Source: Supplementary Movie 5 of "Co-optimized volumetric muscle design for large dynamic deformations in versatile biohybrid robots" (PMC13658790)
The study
The authors use soft-body simulation to choose the geometry of a muscle layer and its scaffold, then build the actuators and test them as small robots. Each is a bilayer: a 3D-printed, microgrooved GelMA/PEGDA hydrogel scaffold (about 15 × 3.5 × 1 mm) carrying a layer of C2C12 mouse myoblasts in GelMA/Matrigel, differentiated into contractile muscle. The scaffold is passive and elastic.

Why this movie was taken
It is part of the tests of a bioactuator whose buoyancy was tuned so that it stands on the bottom of a dish in medium and is meant to walk. It is filmed without pacing (label "Spontaneous") and with electric-field pacing at 1 Hz and 2 Hz (4 V/cm); the condition is printed in the frame. The first frame reads "Spontaneous" and the last "2 Hz". Greyscale video, single view, no fluorescent marker; the framing differs between the first and last frames. Scale bar 5 mm. No clock is printed, and the frame interval and playback speed are not stated; many frames are duplicates.

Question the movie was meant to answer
How does the bioactuator deform and move, if at all, without pacing and at each pacing frequency?

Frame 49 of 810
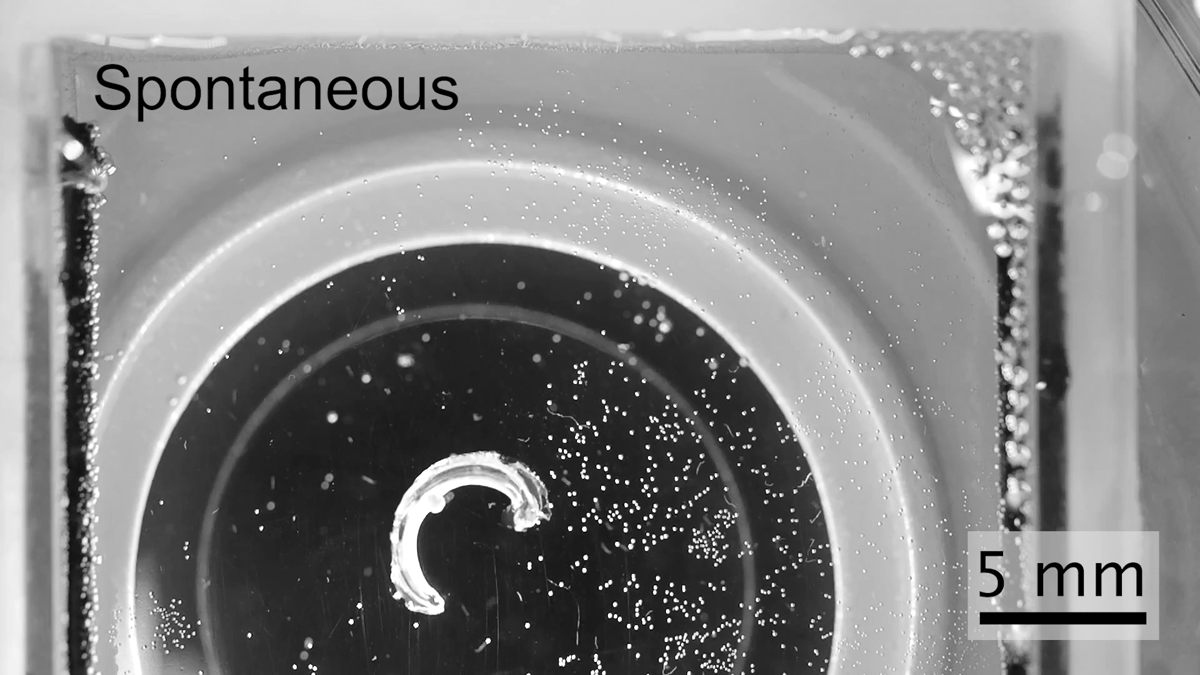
The actuator is a soft bilayer in which living muscle bends a passive elastic strip. C2C12 myoblasts in the GelMA/Matrigel layer have fused into myotubes, ideally aligned by the scaffold's microgrooves so that their forces add along its length. In such cells, depolarization releases calcium from the sarcoplasmic reticulum and actomyosin shortens. Because the muscle pulls on only one face, shortening becomes bending, and the hydrogel springs the strip back as the muscle relaxes. The movie first asks whether the myotubes fire without pacing, then whether field pulses at 1 and 2 Hz drive synchronized twitches, and whether those move the body. Walking also needs unequal grip between the two ends, or each stroke simply cancels.

Here, unpaced, the strip is already curled into an open C about 5 mm across. This bend probably reflects resting myotube tension and gel compaction balanced against scaffold elasticity, which would put the muscle on the concave side, although scaffold swelling could contribute and the layers cannot be assigned with confidence. The visible band is roughly 1 mm wide, nearer the scaffold's thickness than its 3.5 mm width, so the strip appears largely edge-on, with bending mostly in view. One frame cannot reveal spontaneous twitching; this posture is the baseline.

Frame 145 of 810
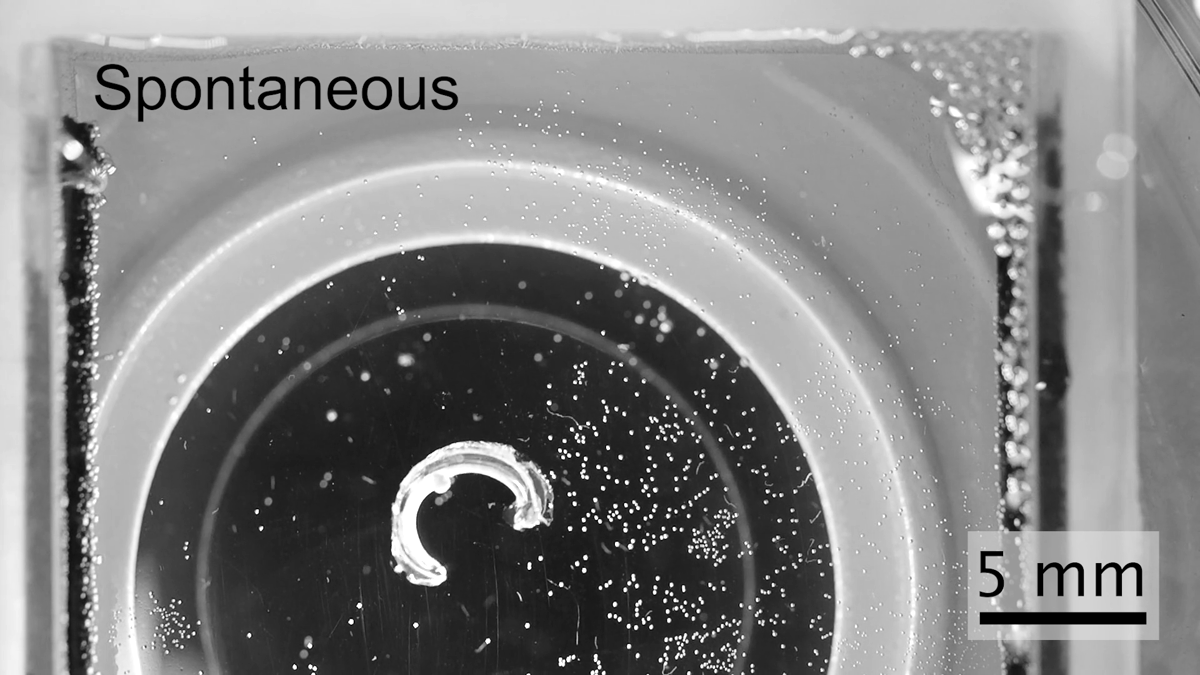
The unpaced myotubes fire in a steady rhythm, and each contraction bends the scaffold. About 14 brief twitches run from frame 49 to now, one every 7.2 frames or so. In the paper's companion movies a 1 Hz pacing cycle takes 25 frames; if this clip plays at the same speed, the muscle beats about 3.5 times a second. In each full twitch the gap between the ends closes from about 3.7 to 2.3 mm, then recoil reopens it. Shortening that deepens the curl supports the guess that the muscle lies on the concave side. Both ends swing in, the longer arm further, so force or freedom to move probably differs along the strip.

So regular and deep a stroke means many myotubes contract together. Strong spontaneous contractions are known in C2C12 on soft gelatin (PMC7411013), though other cultures show almost none (PMC10640616); what coordinates them here is not visible.

The body also moves: the long arm's tip advances about 0.6 mm and the arch 0.4 mm toward its convex side. This travel accrues across twitches, and the tip hardly advances while the strip rests open, so it looks like strokes that recoil does not fully cancel rather than drift.

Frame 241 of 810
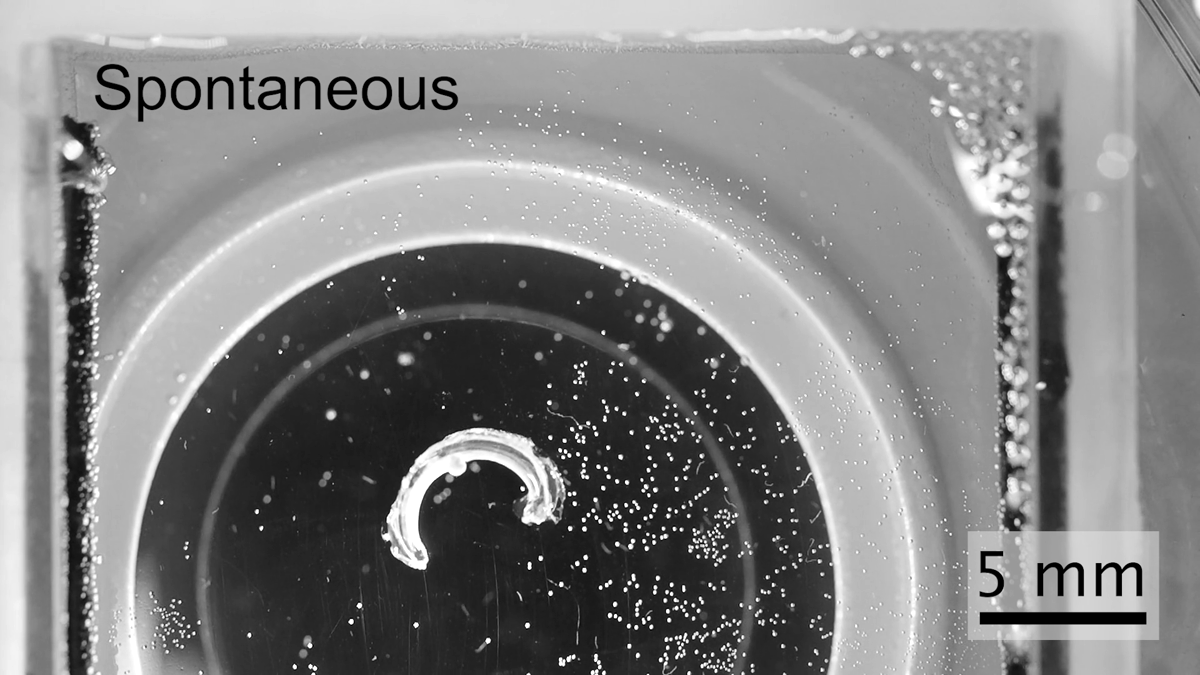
The unpaced rhythm carries on unbroken and keeps turning the body. Thirteen more twitches follow at the same spacing of about 7.2 frames, with no pause and no loss of depth; between them the strip rests fully open. A steady interval like this suggests a pacemaker-like process in the muscle, perhaps a slow redepolarization or calcium release that resets after each twitch, but the movie reports bending, not voltage or calcium.

Between open postures the long arm's tip advances another 0.6 mm and the arch about 0.3 mm toward its convex side, while the shorter end shifts little. During each stroke that short end does slide inward, but it returns, so the body is mainly pivoting about it, turning by about 7°. A likely cause is that the shorter end grips or drags more than the freely swinging arm.

Nearly all of the tip's travel again falls across the twitches and almost none in the open rests between them. Slow flow in the medium would move the strip during the rests too, so the contractions themselves are the better explanation.

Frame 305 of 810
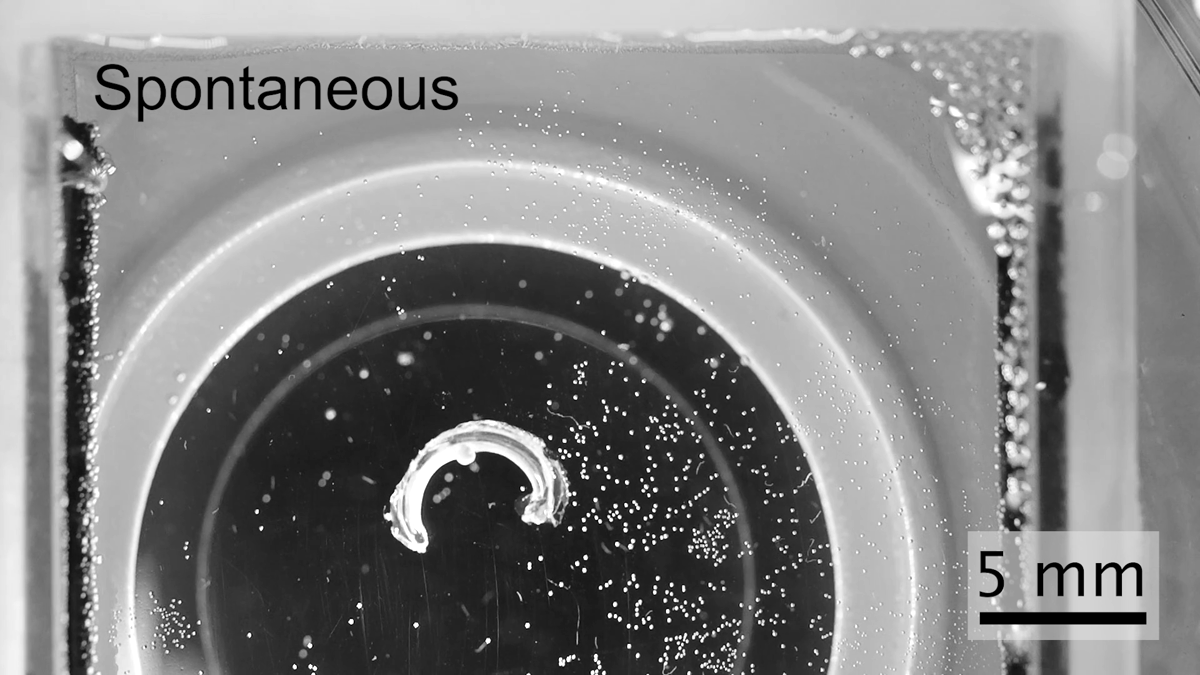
The unpaced myotubes add nine more evenly spaced twitches, and the body keeps a little displacement from each. Half-flexed postures are simply the rising or falling part of a brief, whole-strip twitch: full closures remain as deep as at the start, with the end gap falling from about 3.75 to 2.3 mm, so there is no sign of fatigue or of only some myotubes taking part.

Between open states the long arm's tip advances about 0.4 mm and the arch 0.2 mm toward its convex side, while the shorter end barely shifts, which again fits a dragging or gripping short end that acts as a pivot. Each twitch is worth only about 0.05 mm of travel at the tip, roughly one twentieth of its inward swing. Most of every stroke is therefore undone by recoil, and the small remainder is what moves the body.

The field appears to be off: the bubbles along the probable electrodes neither grow nor move during this clip. The regularity is thus probably the muscle's own, although earlier pacing could have left those bubbles and conditioned the tissue.

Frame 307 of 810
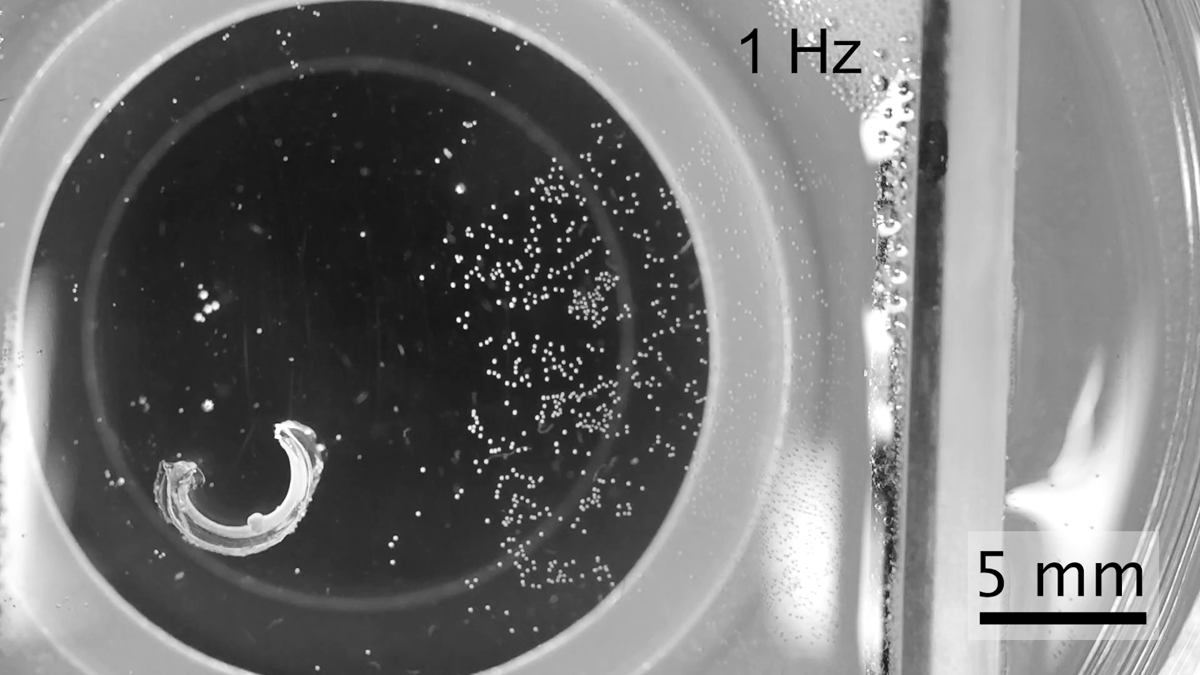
The test moves from self-generated firing to 1 Hz field pacing, but no contraction can be read across this change of clip. It appears to be the same actuator: the small bulge on the concave face, the dense bright arm and the frayed, translucent shorter end recur in the same order. Relative to the dish ring, the body has turned by roughly half and lies about 8 mm away. Handling, drift or unfilmed crawling could explain this, so it should not be counted as walking.

The C is still about 5 mm across with a similar opening, so the balance between muscle tension and scaffold elasticity is broadly preserved, although the phase of any twitch is unknown.

Known field-paced myotubes depolarize almost together at each pulse above threshold. Because the unpaced strip was already twitching regularly and as a whole, regular flexion alone will not prove capture here. The test is timing: captured twitches should fall at fixed intervals of one second, about 25 frames if playback matches the companion movies, rather than at the muscle's own interval of about 7 frames.

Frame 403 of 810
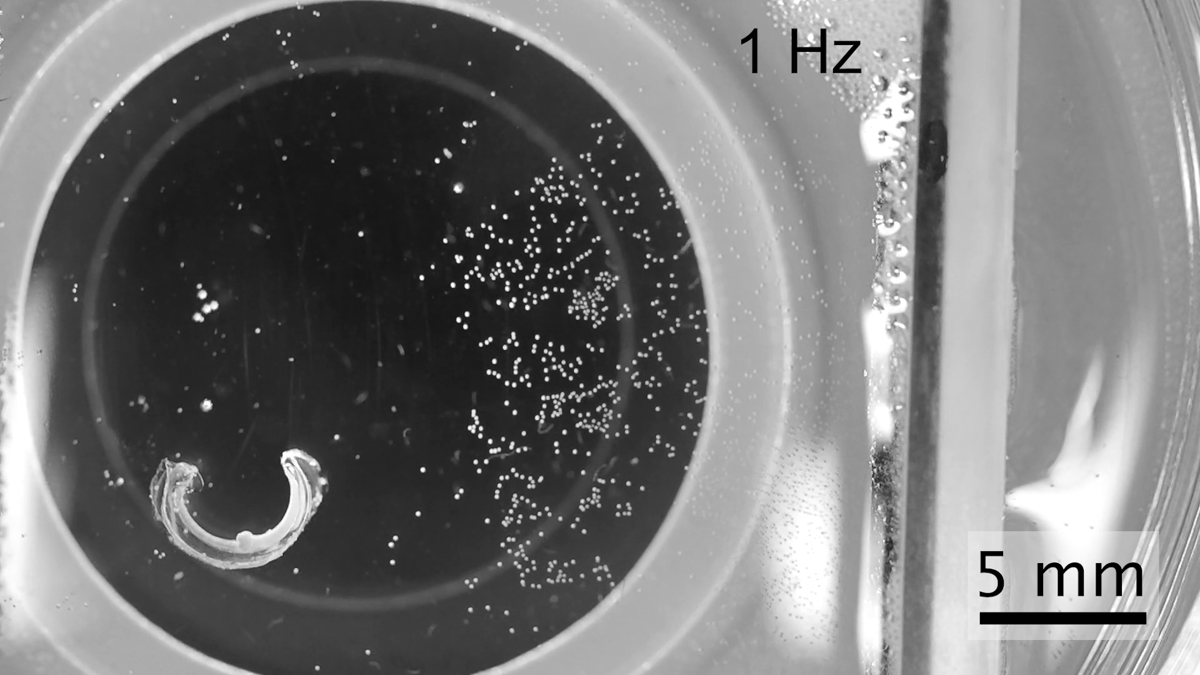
Under 1 Hz pacing the muscle contracts more often than the field should fire. About eleven twitches occur by now, close to three in every 25 frames, and 25 frames make one second in the paper's companion 1 Hz movie. One in three recurs at an almost fixed 25-frame interval, as expected of a twitch driven by each pulse; the two between are less evenly spaced and are probably the muscle's own firing. Bubbles now build up along the electrode, so the field is on. If this clip were instead played three times faster, every twitch could be paced, but the spacing should then be even.

Both ends swing inward, the long arm further, and the gap between them closes by up to about 1.4 mm, as deep as without pacing.

The long arm's tip advances about 0.8 mm and the arch 0.4 mm toward its convex side, while the frayed shorter end hardly advances. Nearly all of this falls across twitches rather than in the open rests. The body now faces roughly the opposite way in the dish, so the repeated direction follows the actuator. Together these favour stroke-driven pivoting over drift.

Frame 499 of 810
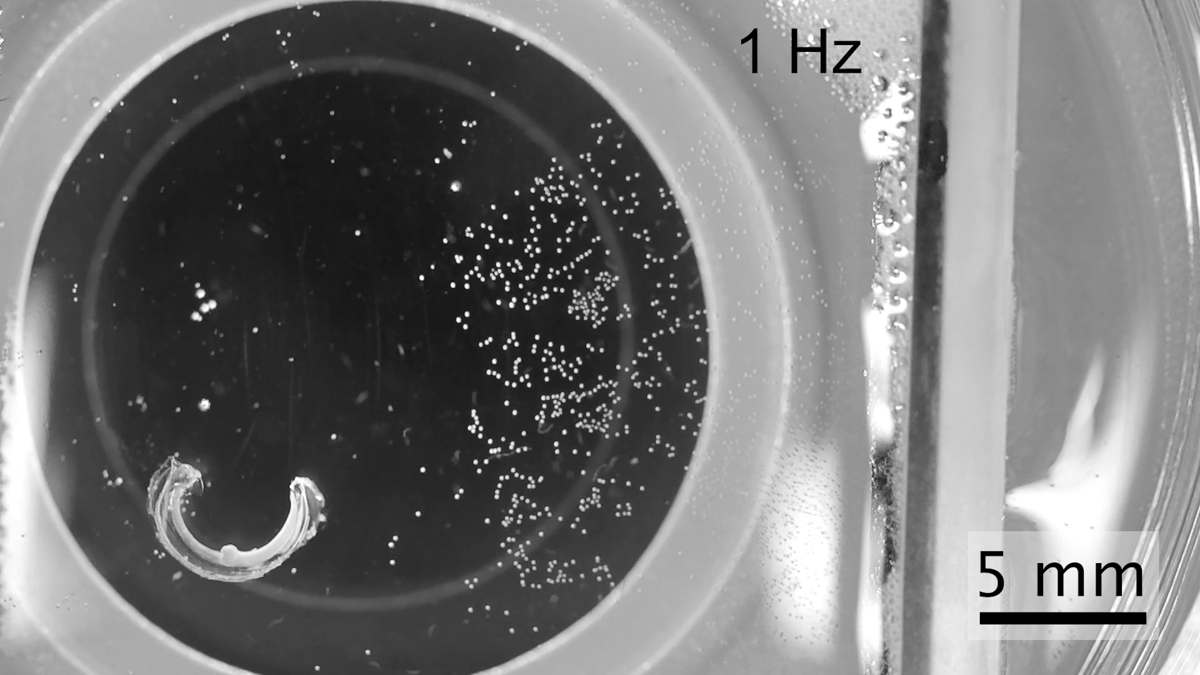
The muscle keeps contracting strongly under the 1 Hz label, with twelve twitches in this interval. The three-per-cycle pattern holds: one twitch returns every 25 frames with hardly any jitter, as a pulse-driven response should, while the other two wander by about a frame. Each of these follows the previous twitch by about 9 frames, a little longer than the unpaced interval, and the next pulse then cuts in early. The simplest reading is that each pulse captures the muscle and resets its own rhythm, which fires twice more before the next pulse. This is inferred from timing, since the pulses themselves are not shown.

Closures stay as deep as before and the strip reopens fully between them, so there is no fatigue or lingering tension.

The strip turns by about 11°: the long arm's tip advances about 0.7 mm and the arch 0.3 mm toward its convex side, while the short end stays within about 0.1 mm. Almost all of the tip's advance falls across twitches and little in the open rests, so the turn is a sum of small uncancelled strokes about a high-drag end, giving pivoting more than straight walking.

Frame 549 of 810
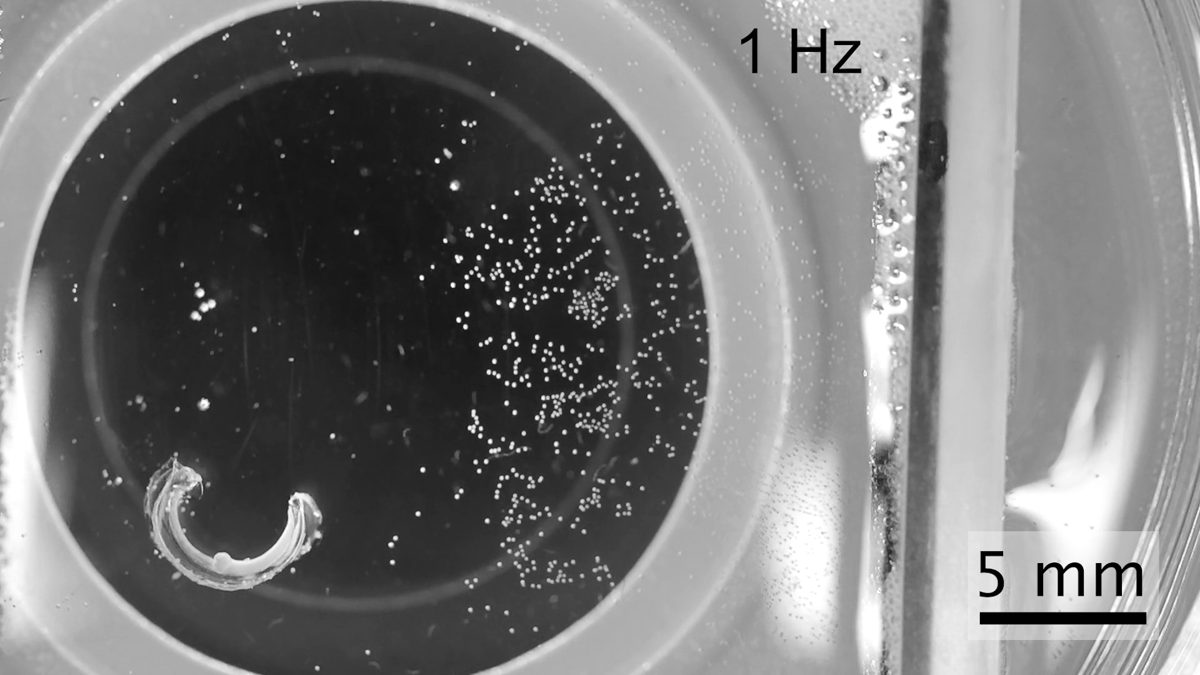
The strip contracts six more times under the 1 Hz label and keeps rotating about its frayed short end. One twitch per 25 frames still arrives at a fixed phase, with less evenly timed twitches between. Two of those in-between twitches bring the ends to within about 1.6 mm, tighter than any earlier in this clip, so the muscle's own firing can recruit at least as much force as a pulse-driven twitch. Full reopening after each shows that scaffold recoil is intact.

The long arm's tip moves a further 0.4 mm and the arch about 0.2 mm toward the convex side, while the short end stays almost in place, a turn of roughly 6°. Most of this again falls across the twitches, so the contractions drive it rather than steady drift.

Over the clip the tip has gained about 0.07 mm per twitch, somewhat more than the 0.05 mm of the unpaced clip, but with fewer twitches per frame. The two effects nearly cancel, so 1 Hz pacing has not clearly boosted net movement, which remains slow turning rather than walking.

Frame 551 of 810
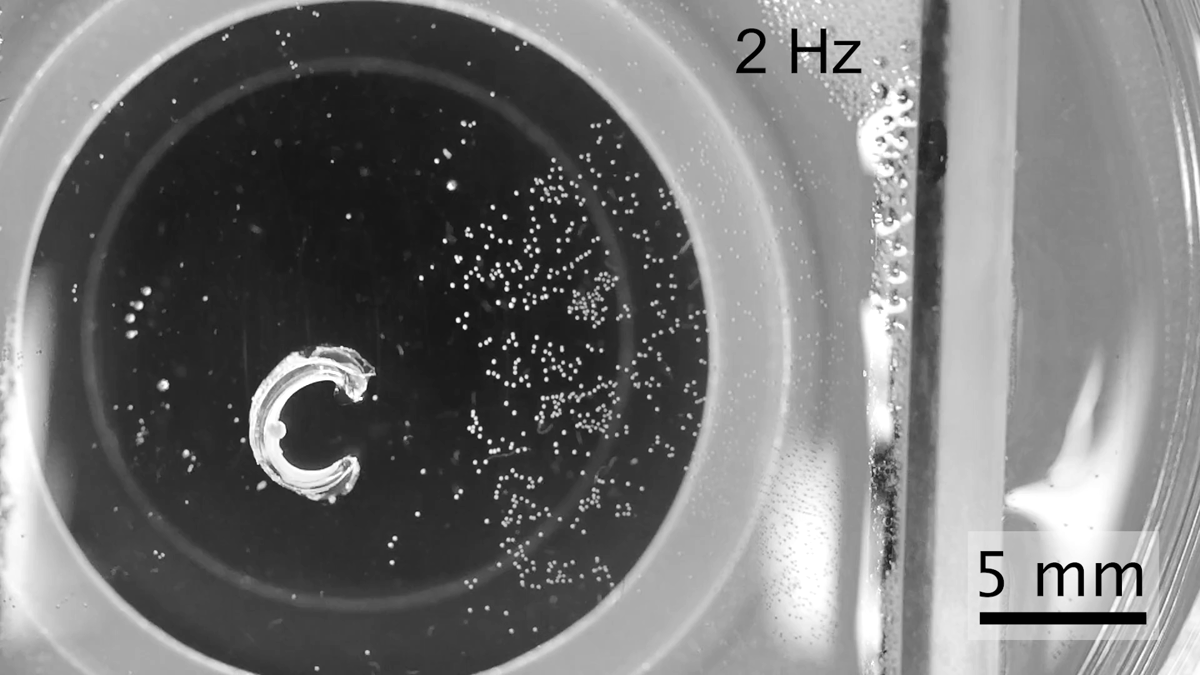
The test moves to 2 Hz pacing in a new clip, and the same strip, recognised by its bulge and frayed short end, now holds a tighter C. Its ends sit about 1.3 mm closer and its span has fallen from about 5.3 to 4.7 mm. That matches a full 1 Hz stroke in size, so a twitch has probably been caught. At 2 Hz a pulse arrives every 0.5 s, and in known muscle a short enough interval leaves relaxation incomplete, raising baseline tension and shrinking the stroke. A changed tilt or resting shape is also possible; only later frames can tell.

The body has turned by about 75 to 90° and shifted about 4 mm, largely toward its former open side, opposite to its earlier travel, and the former pivot has moved about 6 mm. Several loose particles have also moved up to 2 mm, while most specks stayed put. Flow or handling between clips is therefore likely, and this shift should not be counted as walking.

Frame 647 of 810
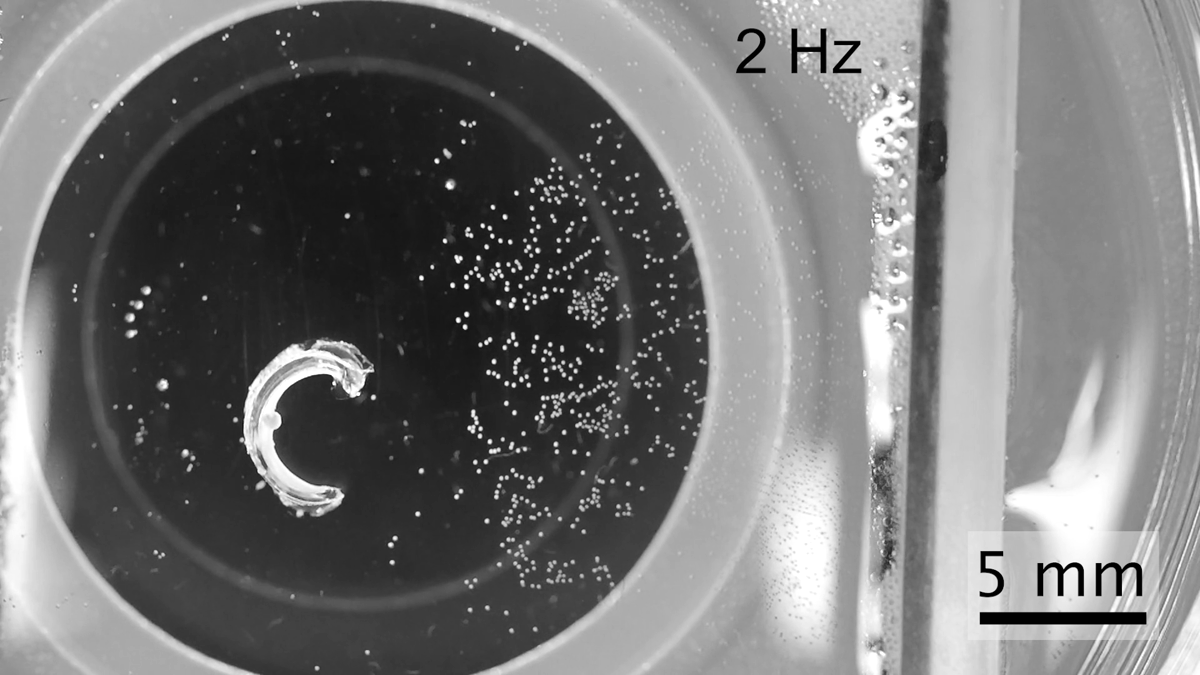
The muscle settles into one clean twitch every 12.5 frames under 2 Hz pacing. Eight occur by now, counting the one that opened the clip, and companion 2 Hz movies have the same 12.5-frame cycle. This is what one twitch per pulse would look like, and the in-between twitches of the 1 Hz clip are gone. Pulses spaced wider than the muscle's earlier interval of 7 to 9 frames would not by themselves prevent extra firing, so its intrinsic rhythm must have slowed or been suppressed, perhaps by repeated pacing.

Relaxation is complete: the gap between the ends closes from about 3.45 to 2.1 mm and reopens within about two frames of the peak, roughly 0.1 s at the companion speed, leaving a long rest before the next pulse. The tight posture that opened the clip was therefore a twitch, not sustained tension or a new resting shape, and calcium is probably cleared well before each pulse.

Between matching postures the long arm's tip advances about 0.5 mm and the arch 0.2 mm toward the convex side, with the frayed end shifting about 0.2 mm. Almost all of this falls across twitches although the strip rests open most of the time, so the strokes drive the pivoting.

